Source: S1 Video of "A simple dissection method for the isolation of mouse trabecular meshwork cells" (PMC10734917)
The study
The authors cut strips of cornea with attached trabecular meshwork (TM, the eye's outflow tissue) from enucleated mouse eyes, culture them pigmented side down in 6-well plates, and test the identity of the cells obtained. Uptake of particles is one of their criteria for TM cells.

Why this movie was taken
It documents the early culture, about one week after preparation. The strain is not given in the caption; it is probably pigmented C57BL/6J, since a separate movie covers albino mice. Left panel: phase contrast, showing cell outlines. Right panel: bright field of the same area, where pigment and dense tissue look dark. There is no stain or fluorescent marker. Printed labels mark the TM/cornea strips and pigment released by the preparation; labels and arrows stay fixed. The other fibre-like objects are not identified. The clock (h:min:s) runs from 0:00:00 to 56:44:58; the frame interval is not stated. Scale bars 1000 µm.

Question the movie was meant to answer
What do cells near the strips do over time, in number, shape and position, and how do they relate to the loose pigment?

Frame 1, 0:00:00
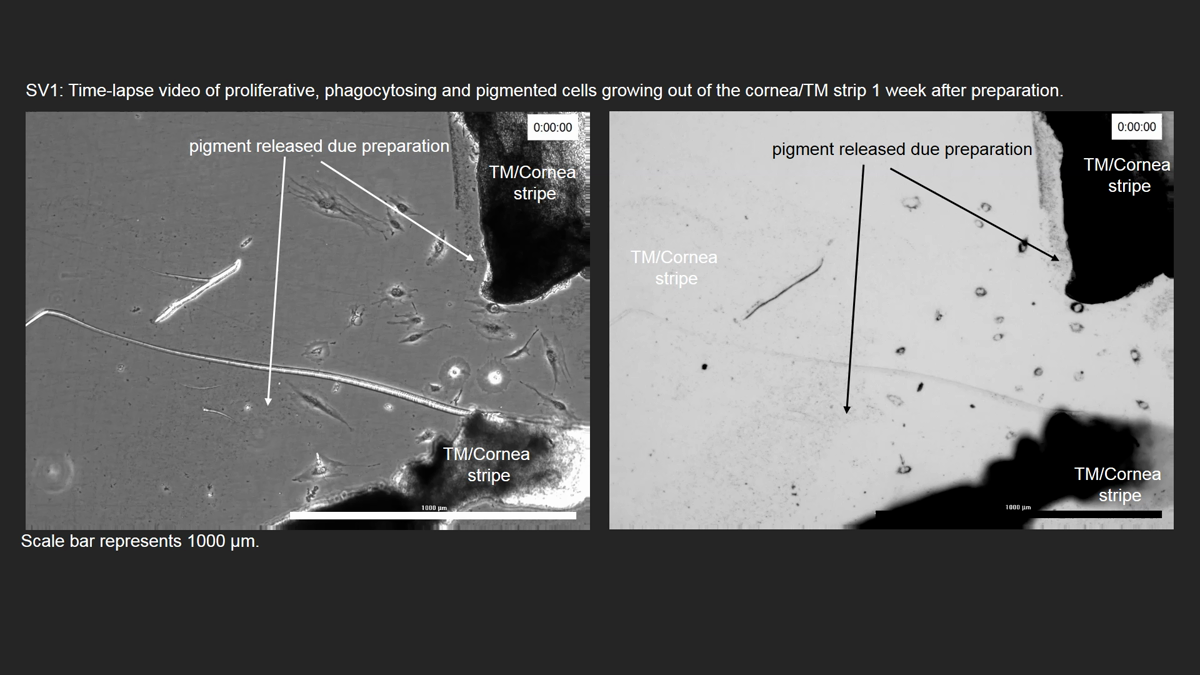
The trabecular meshwork is a filter at the angle between iris and cornea. Its cells line collagen-rich beams and, in the living eye, help keep the outflow path for aqueous humour clear by engulfing debris, including pigment shed from the iris; cultured human meshwork cells load with melanin granules within a day (PMC9217947). Here, strips of cornea with attached meshwork serve as the cell source. Cells that leave them meet a flat, open surface strewn with melanin granules freed by the dissection, so the culture can show whether they migrate, divide and take up particles.

After about a week, outgrowth is established but sparse. About twenty separate cells lie mostly in the gap between the two dense strips, with few farther out, as expected if the strips supply them. Many are spread, spindle-shaped or drawn into several processes, so they are attached and probably motile. Two cells near the lower strip have a phase-bright, raised centre inside a broad, flat skirt. They are attached and partly thickened, perhaps by contraction, rather than rounded up for mitosis or floating.

Many cells already carry pigment: in bright field it forms dark rings around a clear centre, probably granules packed around the nucleus. Fine loose pigment still dusts the substrate and the upper strip's edge. Uptake is a likely source of the cells' load, but one frame cannot exclude melanin-making cells from the iris or ciliary body.

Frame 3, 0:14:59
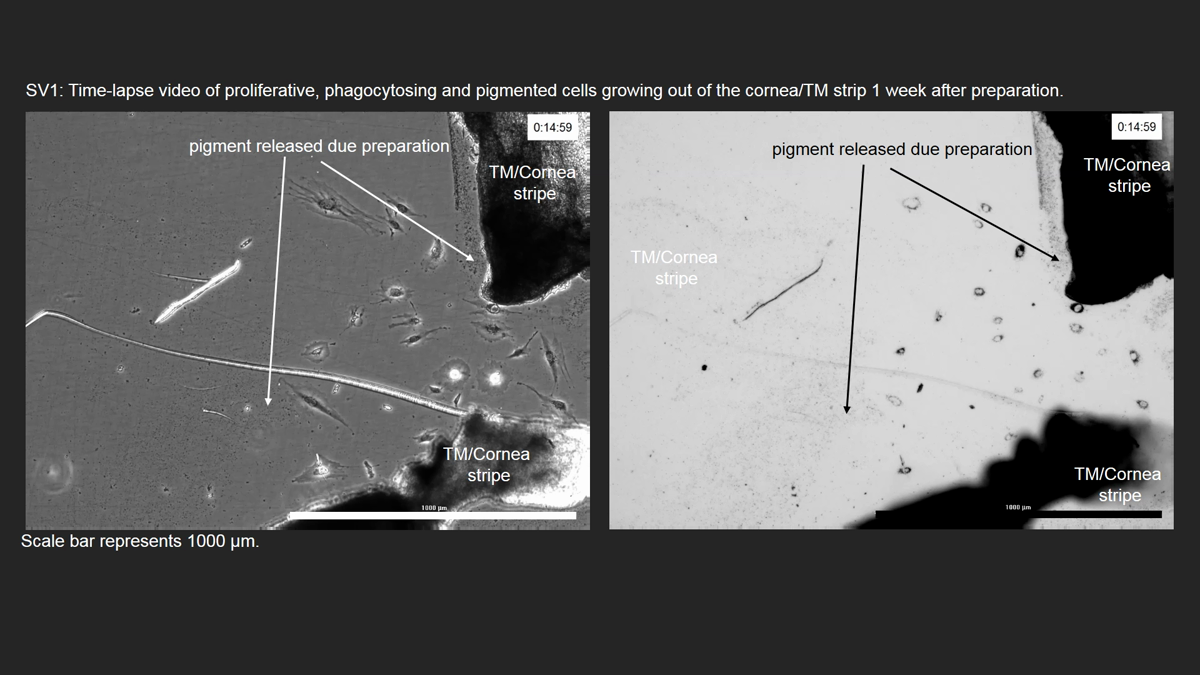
Over 15 minutes the outgrowth barely advances. The large spindle cell below the long fibre and the many-processed cell to the left of the upper strip keep their positions and orientation, as expected of firmly attached cells that move slowly. Their edges are more active: some cells in the gap change the reach and shape of their processes, and a star-shaped one looks slightly more compact. Such remodelling is probably driven by actin at the margins, without yet carrying the cell bodies anywhere.

The exception is a small elongated body near the edge of the lower strip. If it is the same object in both frames, it shifted roughly 200 µm, far faster than spread cells usually crawl, so a loosely attached cell or fragment adrift is likelier, though a fast amoeboid cell remains possible.

The two bright-centred cells keep their flat skirts spread on the dish, so neither is rounding up to divide. Loose granules look crisper, probably from focus; neither release nor uptake is evident.

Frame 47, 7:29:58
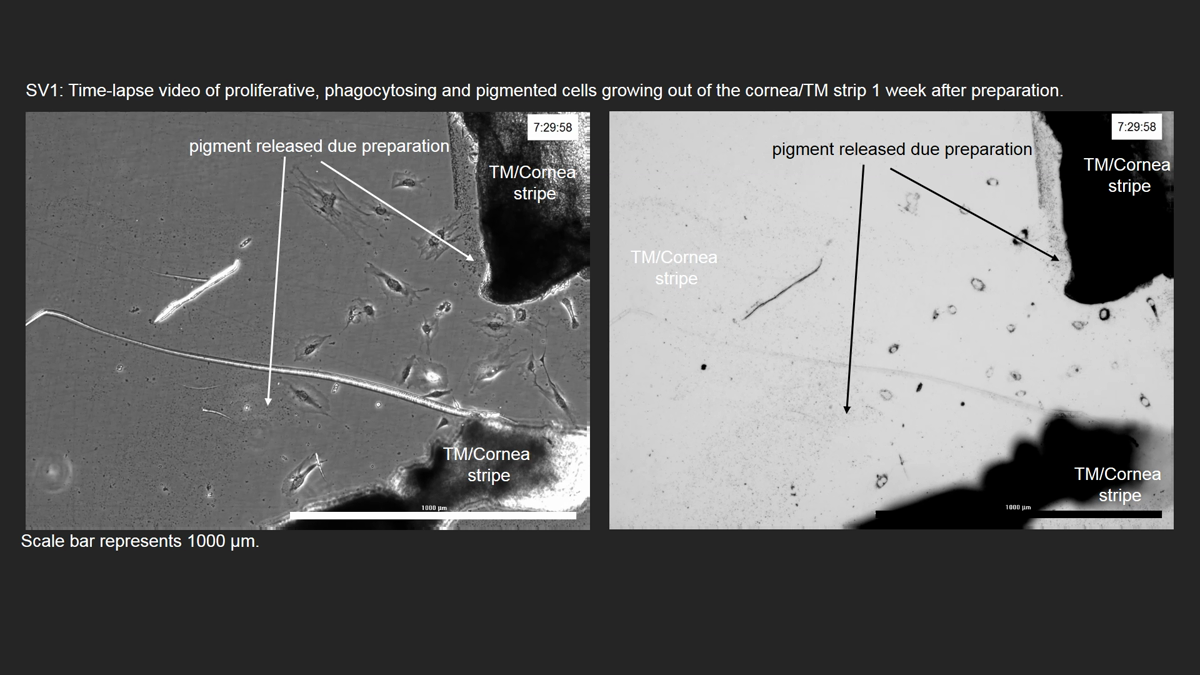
Over seven hours, crawling that 15 minutes could not show becomes measurable, and it runs toward the upper strip as well as away. A pigmented spindle cell from the gap pulled in its tail at about 2:00, reached the strip's underside by 4:00, roughly 170 µm away, and stretched along it. It has now backed off and drawn out lengthwise just below. The heavily pigmented cell tucked against the strip's tip stayed there for hours, then slid about 100 µm along the underside and off its edge. Both were already in the dish, so neither is new outgrowth. Fresh cells appear at the lower strip instead: small pigmented ones gathered at its peak by 5:00, and one crossed the long fibre into the gap soon after 6:00.

The pigmented cell beside the lower strip moved about 80 µm, mostly early, its ring travelling along, so the granules are probably internal.

One bright-centred cell settled from about 6:00, its raised centre sinking as it lengthened in place into a spread spindle. Thickening is therefore reversible in an attached cell, probably through relaxing actomyosin tension; its neighbour stays bright. No division is clear, and the loose pigment shows no obvious clearing.

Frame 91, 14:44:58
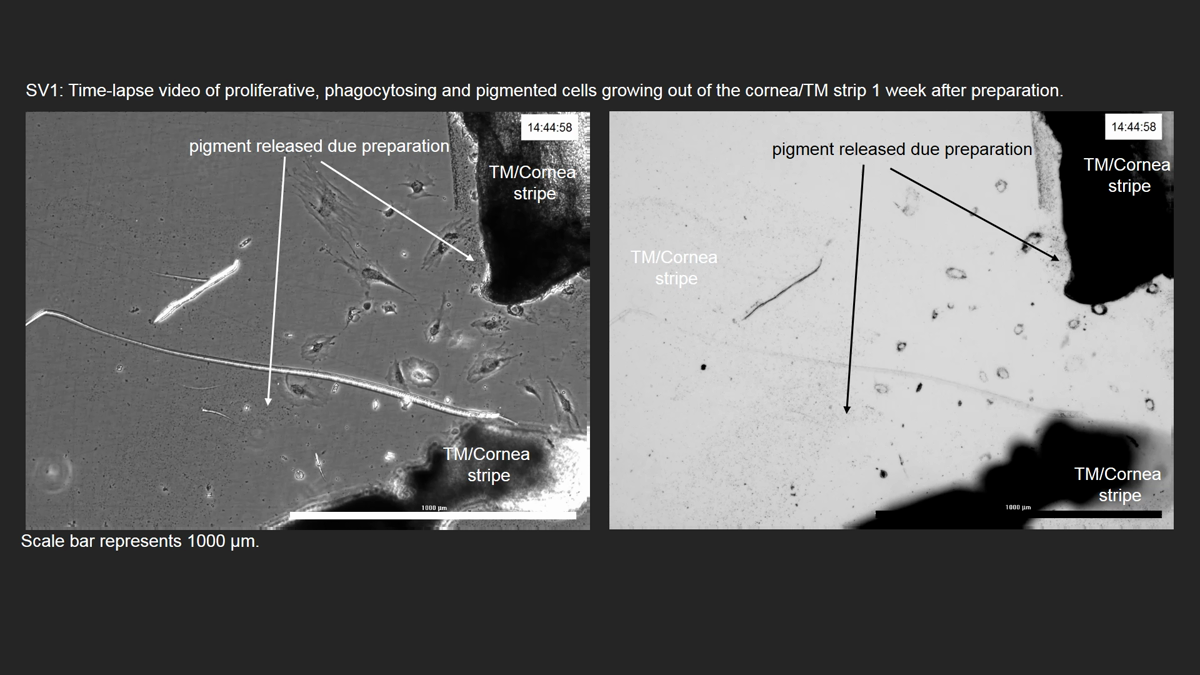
Division is now visible in the gap. A small pigmented cell beside a motionless dark clump rounded into a phase-bright ball at 9:15, its ring packed into one dot. By 10:00 it was two joined bodies, and by 10:30 two small cells about 60 µm apart, each with its own faint ring. Mitotic cells typically loosen their adhesions and stiffen their actin cortex to round up, then respread. Both daughters carry granules, strong evidence that pigment is intracellular and that division dilutes each cell's load.

Traffic at the upper strip continues both ways: the cell drawn out below its underside compacted, moved back and was lost against the tissue by 10:30. A pigmented cell, the same or a new one, reappeared at that edge from about 12:30. Its heavily pigmented neighbour crept back into contact with the underside. Farther out, a pigmented cell crawled roughly 85 µm away from the tip, carrying its ring along.

The pigmented cell beside the lower strip also rounded, between about 8:30 and 9:15, but its dense clump persists five hours later without daughters, so death or detachment is likelier than mitosis. Debris and a few dark grains now gather at the spread cell below the tip; uptake is not resolved, and the loose pigment shows no clear clearing.

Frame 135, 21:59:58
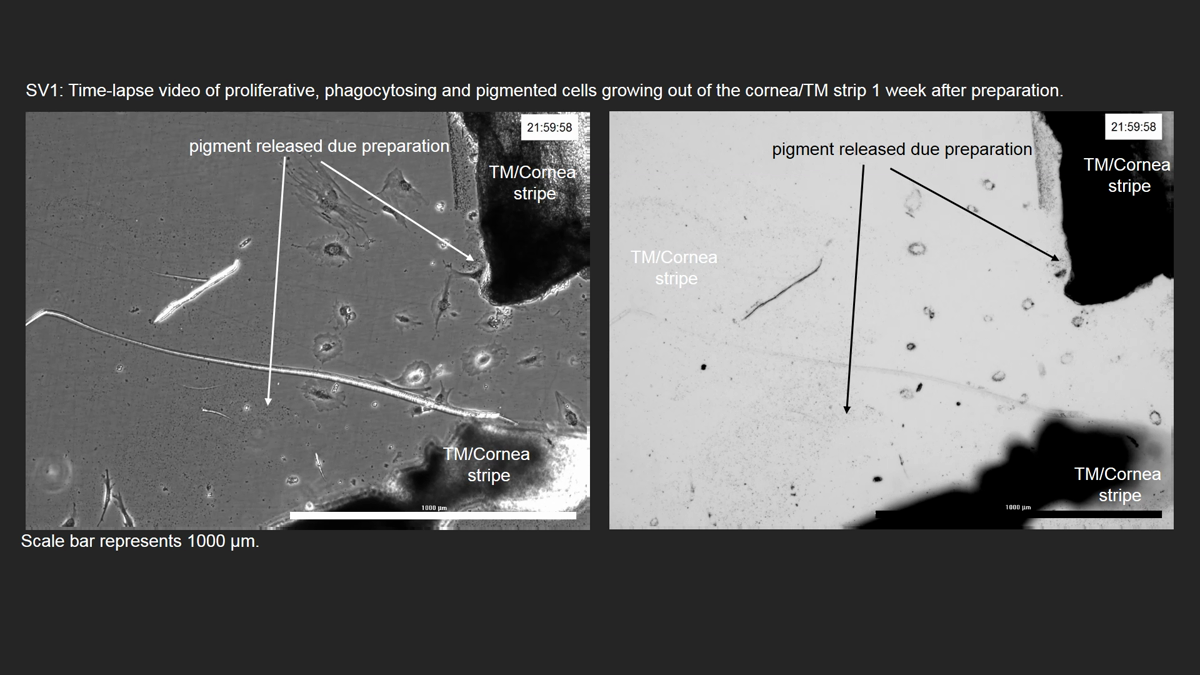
A spread cell now turns stepwise crawling into real displacement. The large pigmented spindle cell between the long fibre and the upper strip crept only about 50 µm by 20:15 while its front process reached away from the strip. Its rear then pulled in, it contracted to a bright body near 21:00, and by now it has advanced about 110 µm and spread again around its pigment ring. Release of rear adhesions and actomyosin contraction probably drove this late step. A smaller cell in the gap stretched into a long spindle and crawled about 90 µm the other way, toward the tip.

A pigmented cell on the upper strip's flank crawled onto the tissue, its thin process trailing behind, and was lost against it by 20:00. Another, at the tip since about 17:00, probably gives rise to the dark process there now.

New cells arrive from outside the field: three spindles have entered beyond the lower strip's far end since about 15:00, so rising numbers there reflect immigration.

The large cell nearer the upper strip, flat for hours, again raises a bright centre within its skirt. One small daughter of the 9:15 division has moved onto the motionless dark clump. The failed cell beside the lower strip remains a clump, and the loose pigment shows no clear clearing.

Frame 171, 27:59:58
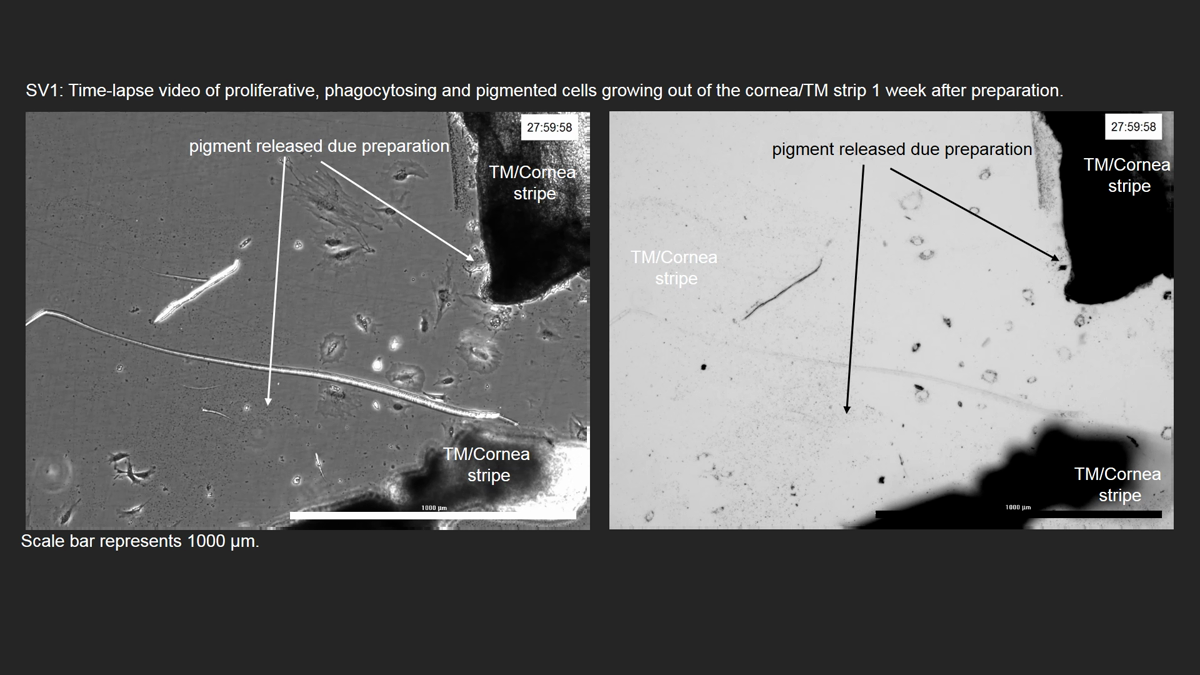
A burst of division doubles several pigmented cells. The spindle cell that advanced earlier, left of the upper strip, was still spread at 25:30, a phase-bright ball with packed pigment by 25:45, and two pigmented bodies by 27:00; its daughters are now flattening, about 55 µm apart. Beyond the lower strip's far end, two of the newly arrived cells also divided, one rounding at about 24:45 and the other at 25:45, each giving two daughters within the hour. Proliferation therefore continues in pigment-laden cells, and numbers there rise by division as well as immigration.

Cells also handle loose pigment. The small daughter cell spread over the motionless dark clump in the gap and from about 23:30 began to carry it away; the clump had not moved for the previous 20 hours. Enclosure is likely, though carriage on the surface cannot be excluded. Below the long fibre, a broad flat cell reached a dark rod of pigment, which had lain still for 24 hours and has since been swung round. Where the newcomers have crawled, fine granules have thinned by roughly a third, while untouched patches are unchanged.

The clump beside the lower strip is still undivided some 18 hours after rounding. The dark process at the upper strip's tip has also been a compact clump since about 25:00, perhaps another failing cell.

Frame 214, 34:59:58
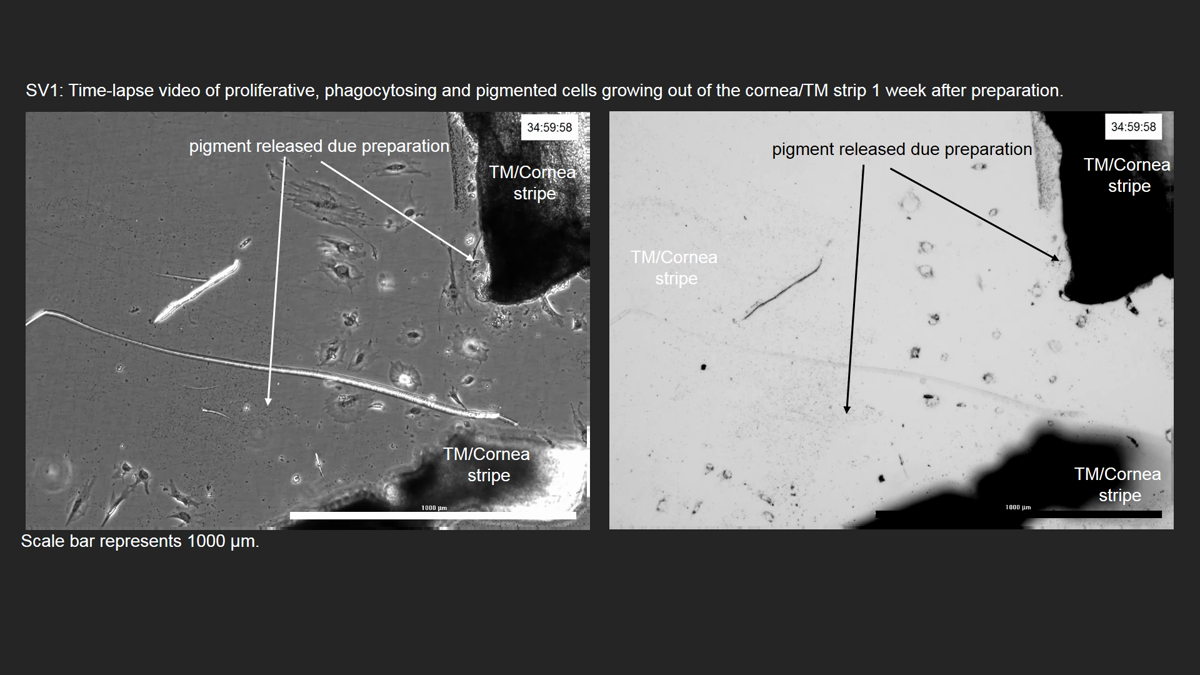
Pigment is disappearing from the dish where cells crawl. Beyond the lower strip's far end, the granules dusting the ground these cells have crossed are down by about 70% from their early number, while patches without cells keep theirs. Over the same hours, two cells followed there darkened from faint rings to loads two to five times greater. Phagocytosis is the likeliest explanation, as expected of meshwork cells; no single granule is seen being enclosed, and some could stick to the cell surface.

The division left of the upper strip was productive: both daughters survive, spread again and move apart, from about 55 to 85 µm, each still holding pigment. The four daughters beyond the lower strip also crawl actively, joined by a further arrival.

Two large pigmented cells in the gap raise phase-bright centres between about 30:00 and 31:30 while a flat skirt stays attached; the one nearer the upper strip is fading now. Both have thickened and relaxed before without dividing, so contraction is likelier than mitosis. Below the fibre, the flat cell has swung its pigment rod further and begun to drag it along.

Beside the upper strip, a spindle cell lengthened and crept about 35 µm toward the tissue. Drifting bright bodies come and go, as debris would.

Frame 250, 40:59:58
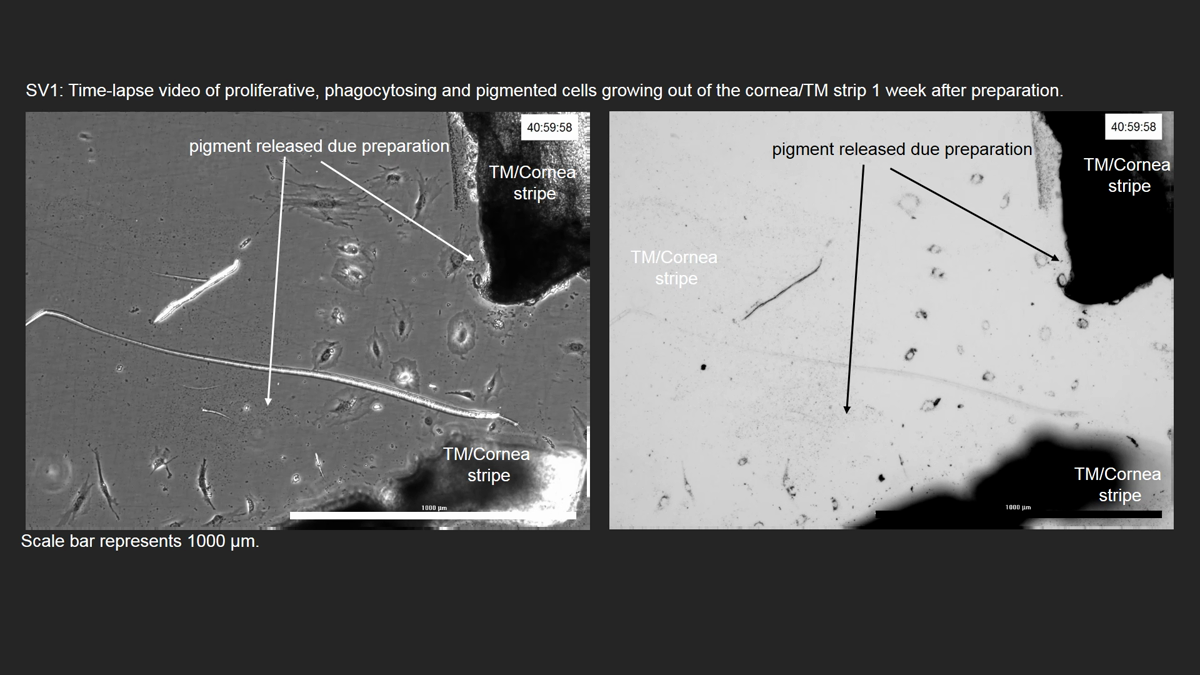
The bright, thickened state in the gap keeps reversing, which argues for living, contractile cells. The large pigmented cell nearer the upper strip lost its bright centre and spread into a broad, flat skirt by about 38:00, then thickened again within that skirt. Both daughters from the division left of the upper strip, still roughly 85 µm apart, developed similarly raised centres without re-dividing. Cycling actomyosin tension is a plausible cause; the cell beside the long fibre has stayed bright throughout this interval.

Nearby, two compact pigmented cells stretched into spindles with little displacement, probably polarising before a crawl.

The spindle cell flanking the upper strip pulled in its trailing end around 37:00–38:00 and moved about 100 µm along the tissue edge, where the fine pigment has thinned as it arrived. A heavily pigmented cell that has been crawling along the strip's underside for hours leaned out into the dish until about 37:30, then returned and was lost against the tissue by 39:00: a repeat of the two-way traffic, not a new release.

Beyond the lower strip's far end, clustered cells spread apart as long spindles, perhaps repelled by contact. The ground beneath them is now largely bare of fine granules, with about four fifths gone, while areas without cells remain dusted.

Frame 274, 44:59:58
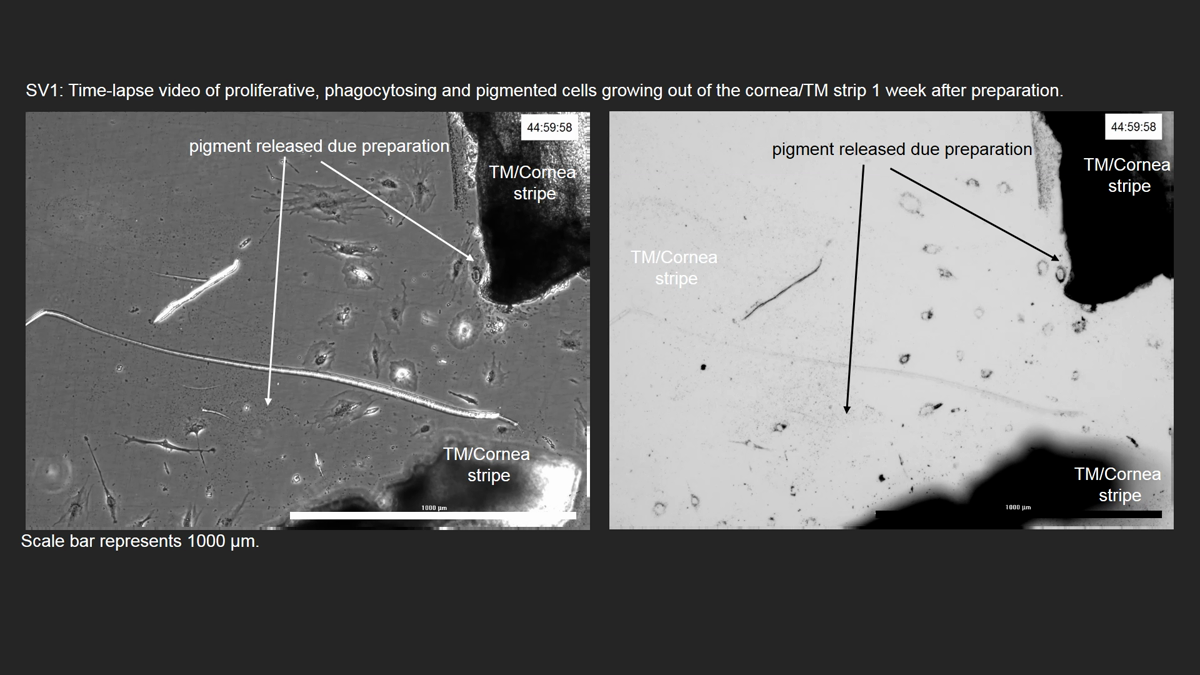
Sister cells now take different shapes. The upper daughter of the division left of the upper strip stretched into a spindle by about 42:15, probably polarising to crawl, while the lower kept a bright, raised centre; they stand about 115 µm apart, from 90, both still pigmented. Their behaviour is evidently not set by shared ancestry alone.

The large cell nearer the upper strip contracted again to a bright, compact body by about 43:00 and stays thickened, supporting reversible tension. The one beside the long fibre has not relaxed in this interval.

Beyond the lower strip's far end, a cell drew out into a spindle roughly 300 µm long by 43:00. A heavily pigmented neighbour crawled about 140 µm into the still-dusted patch toward the long fibre, trailing a long process, and another was lost from view at the strip's end, so local counts depend partly on migration and loss. The already cleared ground stays bare behind them, and granules are thinning in the patch the cells now enter, so clearance follows the cells. Below the upper strip's tip, a pigmented cell stayed put while its granules spread, then regrouped, consistent with internal reshaping.

No new division is clear. The failed cell's clump persists about 35 hours after rounding.

